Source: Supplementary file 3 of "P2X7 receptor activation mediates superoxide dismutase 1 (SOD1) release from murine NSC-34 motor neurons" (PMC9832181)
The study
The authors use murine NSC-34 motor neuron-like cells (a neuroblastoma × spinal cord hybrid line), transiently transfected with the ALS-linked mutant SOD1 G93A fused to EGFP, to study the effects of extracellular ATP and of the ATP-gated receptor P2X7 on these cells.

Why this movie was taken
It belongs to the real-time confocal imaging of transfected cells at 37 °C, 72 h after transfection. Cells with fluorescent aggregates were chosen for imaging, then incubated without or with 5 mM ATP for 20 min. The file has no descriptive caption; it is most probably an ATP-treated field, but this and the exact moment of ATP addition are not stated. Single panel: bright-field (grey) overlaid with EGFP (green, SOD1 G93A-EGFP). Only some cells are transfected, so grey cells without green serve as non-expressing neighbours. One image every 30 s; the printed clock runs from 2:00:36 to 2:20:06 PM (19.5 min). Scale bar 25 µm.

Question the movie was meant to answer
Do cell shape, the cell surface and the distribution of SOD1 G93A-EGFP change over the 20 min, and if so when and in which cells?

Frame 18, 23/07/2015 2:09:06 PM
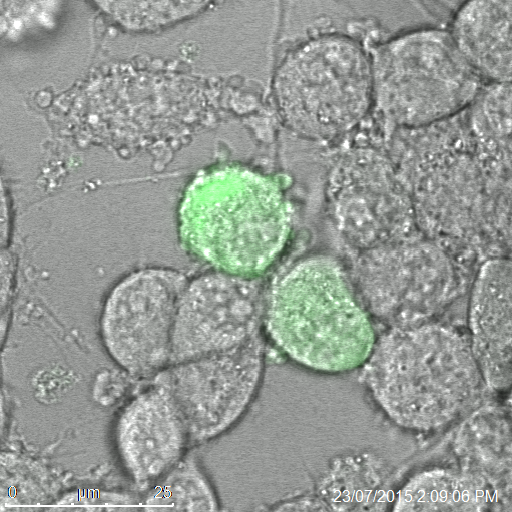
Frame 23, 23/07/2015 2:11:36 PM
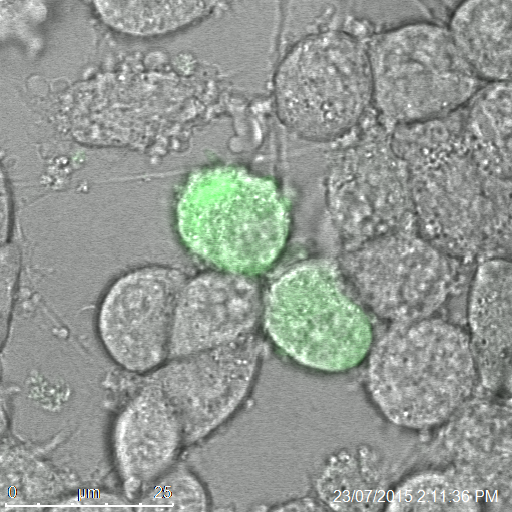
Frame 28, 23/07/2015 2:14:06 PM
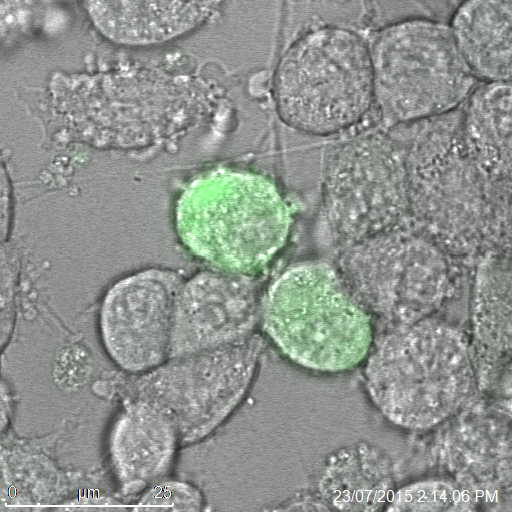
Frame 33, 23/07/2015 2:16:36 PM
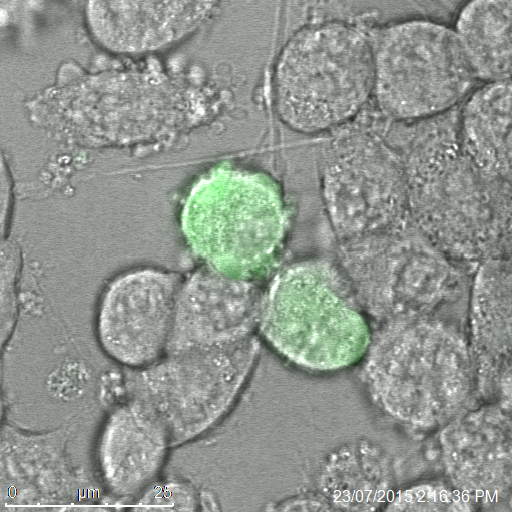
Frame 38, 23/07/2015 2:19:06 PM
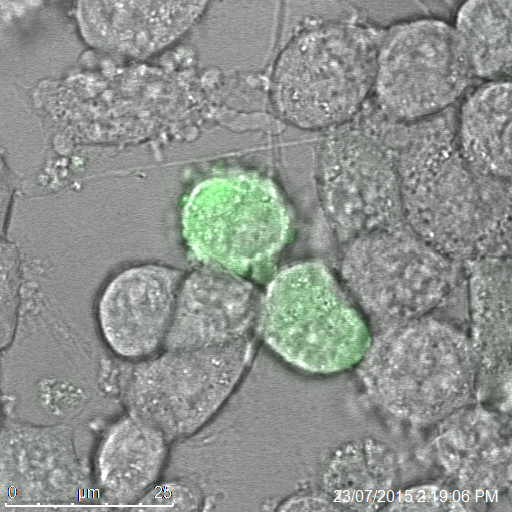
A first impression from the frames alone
Late blebs return to two opposite flanks instead of appearing at random. Frames: once the early all-round blebbing ends, larger EGFP-filled blebs rise repeatedly on the lower free flank (about frames 16, 19, 24, 27, 29, 37, 40) and on the flank facing the cell sheet (about frames 14, 21, 27-28, 31, 36, 40). The flanks sometimes seem to take turns (29 then 31, 36 then 37), and in frame 40 both are active. The notes treat the sites as simply shifting. Established: blebs start where the cortex or its membrane attachment is weak, and one bleb can relieve pressure and suppress others. Inference: each cycle may leave a weakened patch that primes the next bleb, or the two flanks may lie between retained adhesions. The apparent alternation would fit competition for one shared pressure. Small top blebs also occur, so the preference is not absolute.

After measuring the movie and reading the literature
Late blebs avoid one side, without alternating flanks
In the one ATP-treated, motor-neuron-like cell that could be measured, larger surface bubbles kept forming on its lower-left and right sides but rarely on its open left side, and the two busy sides did not take turns.

This rests on one cell. The supplement says the three movies are fluorescent, bright-field and overlay recordings of one field in 5 mM ATP, so there is no replicate and no control. Labels that could show the cause are absent.

I mapped the edge of the upper SOD1-EGFP cell by angle in every frame of the green-only file. The cell does not turn. Blebbing never pauses, so blebs do not 'return'. The preference for two flanks is partly right: of 32 larger late blebs, 14 rise on the right, 7 at lower left, 7 at upper right, 2 at the top and 2 on the open left side; the two flanks hold 21 where 10.9 are expected. Small blebs are spread more evenly, with many at the top. The lower-left spot rises nine separate times in 13 min, but it also blebbed in frames 4 and 11-12, and as a hot spot it does not beat a random model once every window is allowed (p=0.27).

The more secure feature is the quiet left side: 2 of 32 events against 9.5 expected. It passes a search-corrected test over frames 14-40 (p<=0.007), and an arc chosen in one half is quiet in the other. Bright field also varies least there. Against it, frames 28-40 alone and the early frames are not significant, and focus drifts late, as the refocused panel of Fig. 5C confirms.

The proposed alternation fails. Activity on the two flanks is weakly positively correlated in every setting, and both bleb together in frames 19, 27 and 40. Faster competition could be missed at 30 s per frame. A published model says one bleb's pressure drop should hinder others, yet notes that simultaneous blebs are seen.

The best account is a lasting regional difference under the membrane. In HT1080 cells, vimentin-rich edges stay quiet while vimentin-poor edges bleb; a contact corner could favour the lower-left spot, as concave membrane does in Dictyostelium. Both are inference here.

The paper reports bleb timing, size and occurrence with or without SOD1-EGFP; the passages and figure read do not say where blebs form. The most novel reading left open is that the side holding the SOD1 aggregate resists blebbing: larger late blebs point away from it. Small and early blebs do not show this clearly, the direction was picked afterwards, and one cell cannot settle it.

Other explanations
1. Random choice of sites on the free edge: about 15%. For: busiest-window scan p 0.24-0.65, half-profiles disagree without the left arc, no bias in frames 28-40 alone (p 0.13-0.37). Against: quietest-arc scan p<=0.007 for 14-40, held-out tests, two-window p=0.015.
2. Two flanks competing for one pressure (first reader): under 5% at this sampling. Against: weakly positive correlation in all nine settings and repeated co-activity. Limit: 30 s frames cannot exclude faster competition.
3. Focus or section effect: about 20%. For: focus drifts (bright-field sharpness 21.8 to 16.2, aggregate contrast 3.8 to 2.0), and Fig. 5C at 20 min against '20 min refocused' shows the recorded plane had left the plane of the sharp aggregate. Against: deficit is strongest before most of the drift (0.28 in frames 14-27), and bright field agrees.
4. Corner geometry beside cell contacts: about 30% for the lower-left spot, can coexist. For: spot lies just outside contact with the lower grey cell; concave membrane favours blebs in Dictyostelium. Against: right flank is broad; curvature was not measured.
5. Rotation carrying a single patch: excluded.

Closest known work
Nearest, opened: PMC10778383. HT1080 cells with asymmetric vimentin bleb at vimentin-poor edges and stay quiet at vimentin-rich edges. Same: polarised blebbing with a lasting quiet edge. Differs: CK-666 trigger, vimentin imaged, no ATP, no protein aggregate. What is left as new: one ATP-treated SOD1 G93A-EGFP cell with the same kind of polarity, unlabelled cause.
PMC5532237 (opened): Dictyostelium blebs favour concave membrane. Same: geometry biases sites. Differs: chemotaxing amoebae.
PMC4632591 (opened): model of cyclic blebbing; says one bleb's pressure drop should hinder others, yet blebs are seen to expand and contract simultaneously. Same: fits the lack of alternation. Differs: theory.
PMC5454083 (opened): receptor-triggered blebs within about 2 min, lasting at least 90 min, in gonadotropes. Differs: passages read do not analyse sites.
PMC7588466 (abstract only): E-cadherin confines blebs to the front of zebrafish germ cells; migrating cells.
PMC6247771 (abstract only): P2X7 blebbing of human microglia; no site map in the abstract.
PMC5144149 (abstract only): aggresomes in vimentin cages; no blebbing in the abstract.

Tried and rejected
Alternation or competition between flanks: rejected. Rotation: none. Fixed rhythm at the lower-left spot: spectral p=0.019 uncorrected, interval p=0.20, threshold-dependent, near the sampling limit; not claimed. Late 'return' after blebbing ended: rejected, blebbing never stops and the spot already blebs in frames 4 and 11-12. A single significant hot spot: not shown (p=0.27). Aggregate halo hiding left blebs: background similar across arcs. A lagged match between lower left and upper right (+0.56/-0.44) was one of many pairs; not pursued. Replication: impossible, same field. My first draft played down the two-flank preference; the event count (21 of 32) supports it for larger blebs, so that was corrected.

